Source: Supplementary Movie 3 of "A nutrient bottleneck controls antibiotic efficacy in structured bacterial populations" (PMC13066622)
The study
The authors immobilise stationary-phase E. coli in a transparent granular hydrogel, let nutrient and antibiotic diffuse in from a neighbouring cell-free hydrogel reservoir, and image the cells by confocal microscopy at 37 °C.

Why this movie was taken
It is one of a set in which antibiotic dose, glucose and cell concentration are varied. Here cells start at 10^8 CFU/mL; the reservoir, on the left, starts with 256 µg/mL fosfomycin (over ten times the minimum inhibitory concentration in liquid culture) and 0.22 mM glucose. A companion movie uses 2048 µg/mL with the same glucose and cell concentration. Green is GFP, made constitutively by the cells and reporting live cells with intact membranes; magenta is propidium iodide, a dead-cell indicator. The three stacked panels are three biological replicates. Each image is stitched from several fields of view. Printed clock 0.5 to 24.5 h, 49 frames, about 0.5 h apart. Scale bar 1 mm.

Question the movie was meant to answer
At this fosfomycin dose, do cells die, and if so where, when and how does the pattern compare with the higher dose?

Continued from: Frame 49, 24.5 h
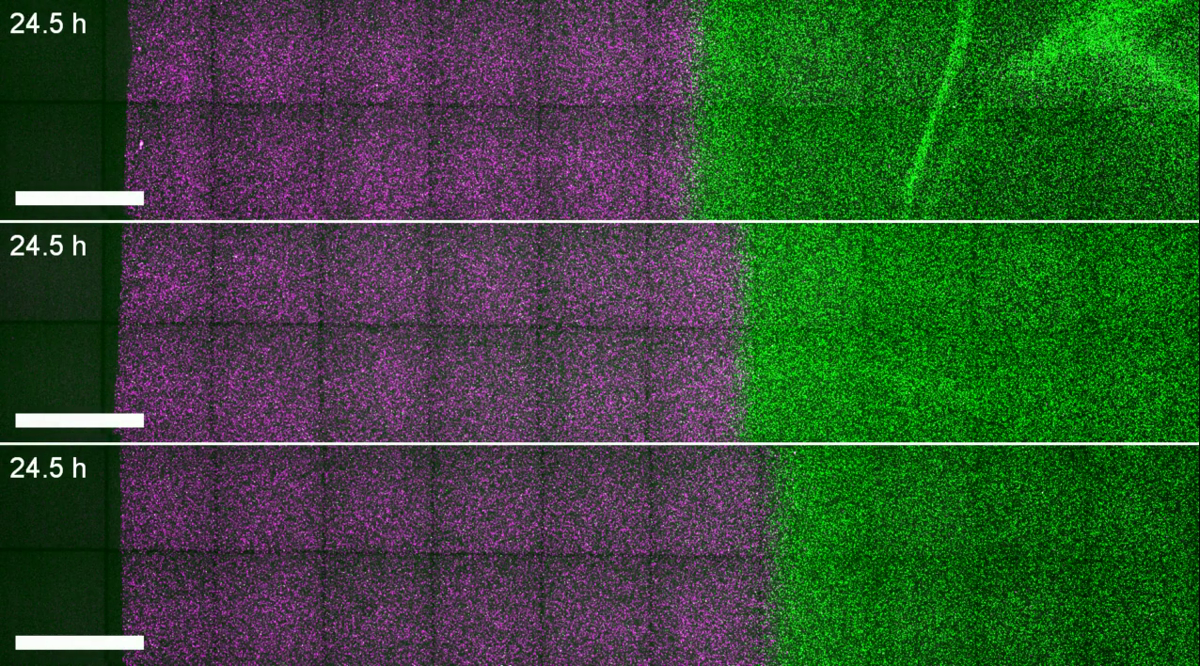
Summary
Stationary-phase *E. coli* fixed in gel live or die by what diffuses in from the reservoir. Fosfomycin blocks MurA, so it probably kills cells that glucose has pushed back into growth, while starved cells are spared.

At 0.5 h nearly all cells are intact and GFP-positive. Propidium iodide-positive cells appear at the interface around 1.5 h, spread through most of the first millimetre by about 2-2.5 h, and by 3.5 h make up most of the first 1.2-1.3 mm. A narrow front then moves inward in all three replicates, reaching about 2.0-2.3 mm at 6.5 h, 3.3-3.8 mm at 14 h, 4.0-4.55 mm at 19 h and 4.6-5.2 mm at 24.5 h. It slows from about 0.3 to 0.1 mm/h, and its depth rises as the square root of time since about 2 h, which points to diffusion-limited supply. Brighter GFP leads the front and doubly labelled cells mark its edge. Dead cells probably stop eating glucose, letting it pass to the next layer. Deeper cells stay intact.

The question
Cells do die at 256 µg/mL: first beside the reservoir at about 1.5-2 h, then layer by layer, with no visible GFP-positive recovery through 24.5 h. The 0.5 h frame shows the intact start, and those at 6.5, 14, 19 and 24.5 h show the advance. The higher-dose companion shows the same pattern: death starts at about the same time, and its fronts end at 4.4, 4.4 and 5.9 mm, the same 4.9 mm mean as here. Replicates vary too much to exclude a small dose effect.

Glucose control is strongly supported by other movies at 2048 µg/mL. Without glucose almost no cells die in 24.5 h; with ten times the glucose the front passes 5 mm by 3.5 h; with ten times the cells, which should eat glucose faster, it reaches only 0.5 mm by 24.5 h. Neither glucose nor drug was measured directly. Loss of membrane integrity and GFP fits lysis, as does GFP-channel haze that rises in the cell-free reservoir when death starts and not in the no-glucose movie; single-cell rupture is not resolved.

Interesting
GFP brightens ahead of death, to about 1.4-1.8 times its starting level, in a zone of up to about a millimetre. No such band forms with drug but no glucose, so drug alone does not cause it. Cells may be feeding and making GFP before their walls fail; in other work on beta-lactams, biomass also rises before lysis and killing tracks growth rate (PMC10333910). Fed cells stressed by drug could still brighten. A growth-rate reporter, or glucose without drug, would test this.

The first replicate's front stays at about 87% of the third's depth from 5 h on. Denser cells consuming more glucose, or slower transport, could do this; starting GFP brightness does not order the three fronts. The ratio is clear, the cause a guess. Counting cells per volume and tracking a fluorescent tracer would separate the two.

The edge stays only a few tenths of a millimetre wide, yet a layer takes longer to die the deeper it lies, from about 1-1.3 h near the reservoir to 2-3 h at 4 mm. Slower glucose arrival probably staggers neighbours more. At each depth propidium iodide staining leads GFP loss by about 0.2-0.5 h, so membranes probably leak before GFP is fully lost. I am moderately sure, because frames are 0.5 h apart and overlapping neighbours could mimic double labelling. Higher-magnification imaging every few minutes would settle the order.

